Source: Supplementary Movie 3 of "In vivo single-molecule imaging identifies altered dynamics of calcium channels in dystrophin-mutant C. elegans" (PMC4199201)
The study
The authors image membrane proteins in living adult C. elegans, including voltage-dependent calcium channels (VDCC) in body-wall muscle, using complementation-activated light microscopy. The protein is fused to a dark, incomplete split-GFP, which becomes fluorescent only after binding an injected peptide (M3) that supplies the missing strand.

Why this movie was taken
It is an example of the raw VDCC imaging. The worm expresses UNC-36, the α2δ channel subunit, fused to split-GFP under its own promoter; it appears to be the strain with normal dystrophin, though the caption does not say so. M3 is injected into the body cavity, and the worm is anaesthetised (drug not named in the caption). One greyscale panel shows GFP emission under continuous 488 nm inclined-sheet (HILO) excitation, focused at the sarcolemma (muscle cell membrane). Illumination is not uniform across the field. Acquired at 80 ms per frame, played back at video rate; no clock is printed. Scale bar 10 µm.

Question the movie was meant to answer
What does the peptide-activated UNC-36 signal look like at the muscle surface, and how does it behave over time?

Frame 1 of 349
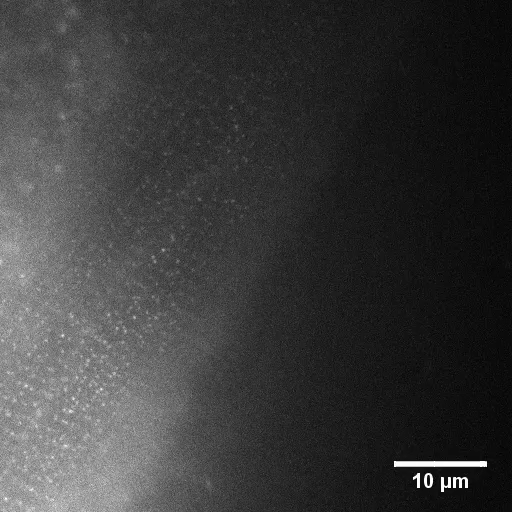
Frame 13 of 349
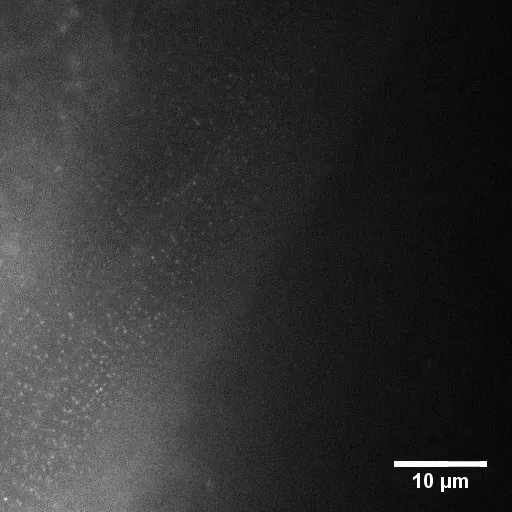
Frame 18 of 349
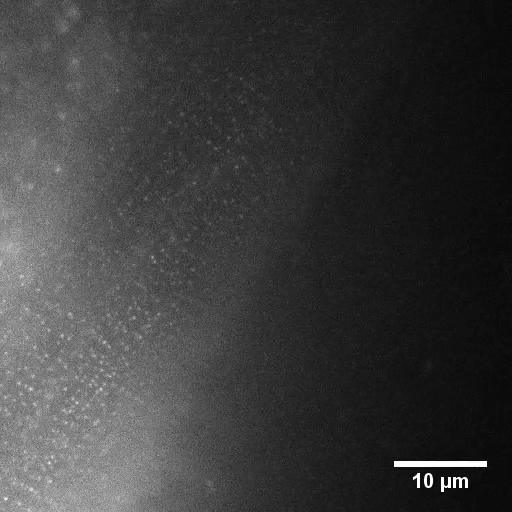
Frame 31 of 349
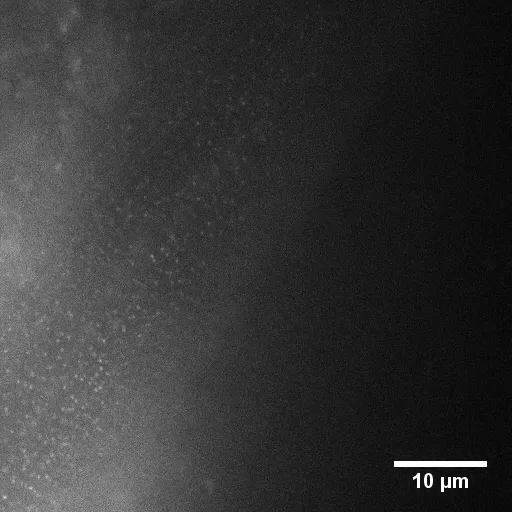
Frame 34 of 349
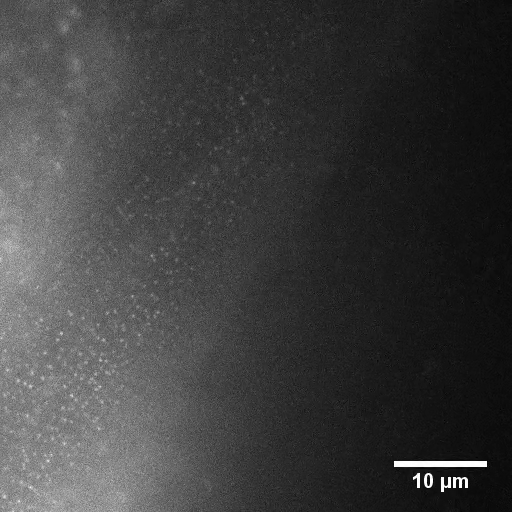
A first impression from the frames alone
UNC-36 puncta form an ordered lattice with roughly micrometre repeat. The early frames show puncta in oblique rows, and the notes measured a repeat of about 1.2-1.5 µm. This lies near the published dense-body spacing cited in the notes. The background does not mention order. It would mean the α2δ subunit is placed by the contractile attachment lattice, setting calcium entry close to fixed points of force transmission. Whether puncta lie on dense bodies, beside them or between them is unknown.

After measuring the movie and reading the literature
Muscle calcium-channel spots lie in sarcomere-spaced rows
In two of four recordings of normal worm muscle, spots marking a calcium-channel subunit lie in rows about 0.94 µm apart, and in those same two recordings the spots also repeat along the rows (1.35 or 0.90 µm); the source paper already places such spots in rows between the muscle's attachment points.

The order is real in part of the movie, local, and largely already in the paper. The decisive test, a dense-body marker in the same live field, cannot be run on these files.

In frames 1-34 the UNC-36 puncta are spaced more evenly than chance: in the lower band nearest neighbours average 0.775 µm, against 0.588 for random placement and 0.666 with a minimum separation. A whole-band test finds no clear lattice. Testing 5 µm patches finds rows 0.94 µm apart in the lower band, at four of four thresholds and in frame 1 alone, within about 5° of the muscle axis. The upper band shows no significant rows in these frames (p = 0.15), and the lower-band rows lose significance in frames 121-240 (p = 0.16). The first reader's 1.2-1.5 µm is not the distance between rows. It reappears along them: shuffling spots only along their rows leaves a 1.35 µm repeat standing out (z = 4.5, p = 0.01), again in the lower band only.

Counting recordings of normal worms, 2 of 4 show rows: this one and the injected worm of Movie 4, at the same 0.94 µm. Movie 5 (p = 0.17) and the resting panel of Movie 6 (p = 0.44, few spots) do not. The dys-1 panels show weak ordering at 0.70-0.77 µm. An along-row repeat appears in 2 of 4 fields, at 1.35 µm here and 0.90 µm in Movie 4. The 'normal contracted' panel of Movie 6 is this same recording (r = 0.91), so the worm was probably levamisole-treated and the panel is no replicate.

The simplest explanation is that channel nanodomains occupy A-band strips between dense-body rows, taking on sarcomere spacing. The paper says so, and Fig 3f shows UNC-36 rows alternating with PAT-3-stained dense bodies in fixed tissue. It also reports over-dispersion and infers two nanodomains per roughly 1 µm sarcomere. This answers most of the reader's open question: between dense-body rows. An earlier study places EGL-19 near dense bodies, a coarser or conflicting description.

What remains new is the along-row repeat. It lies within published dense-body gaps of 1.0-1.5 µm here but differs between recordings. That the attachment lattice positions the channels, or couples calcium entry to force transmission, is untested: nothing here marks dense bodies live or perturbs them. The finding is ordinary.

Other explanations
1. Exclusion only (minimum spacing making random spots look regular): about 10%. For: no clear global lattice; non-significant fields are still dispersed. Against: in the main lower band and Movie 4, local peaks exceed matched exclusion nulls, and rows run along the muscle in the main lower band.
2. Puncta on dense bodies: about 10%. For: published dense-body gaps of 1.0-1.5 µm include the 1.35 µm repeat; PMC2788698 describes EGL-19 overlapping SLO-1 near dense bodies. Against: Fig 3f shows UNC-36 between dense-body rows.
3. Optical, compression, drift or cuticle artefact: about 5%. For: transverse stripes lie beside the muscle band. Against: they run across the muscle, not along it; drift is about 1 px in frames 1-34; rows appear in frame 1 alone.

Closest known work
PMC4199201 (source, opened) is the nearest: same protein and this same movie; rows between dense bodies, and dispersion, reported. Left over: the along-row repeat in 2 of 4 fields.
PMC2788698 (opened, passages): EGL-19::mCherry puncta on muscle membrane, overlapping SLO-1 near dense bodies; different subunit, no spacing analysis in passages read.
PMC8937234 (opened, passages): SLO-2 partly co-localised with EGL-19 in body muscle; no dense-body spacing in passages read.
PMC12703992 (opened, passages): dense-body gaps 1.0-1.5 µm; no channels.
PMC10514701 (opened, passages): EGL-19 isoform tags; no lattice analysis in passages read.
PMC10023163 (opened, passages): CaV1/CaV2 at synapses; no sarcolemmal spacing in passages read.

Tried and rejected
Whole-band structure factor: lower band within the null, upper band above the null 95% but below its maximum. Orientation-free 1.15-1.55 µm test: p = 0.07 main, p = 0.17 Movie 4. Upper band local test: p = 0.15, and with more frames a different, along-muscle peak. Late frames: p = 0.16; Movie 5: p = 0.17; Movie 6 resting: p = 0.44. Movie 4, visibly rowed, is the positive control for the local test; the non-injected half is a weak negative control made mostly of noise detections. Nearest-neighbour distance ranges 0.63-0.83 µm with threshold and frames summed, so its excess over the paper's 546 nm contracted mean is not claimed as a discrepancy. The first along-row look was exploratory and used the same data that set the row direction; a check retests it against along-row shuffles with a scan over repeats.

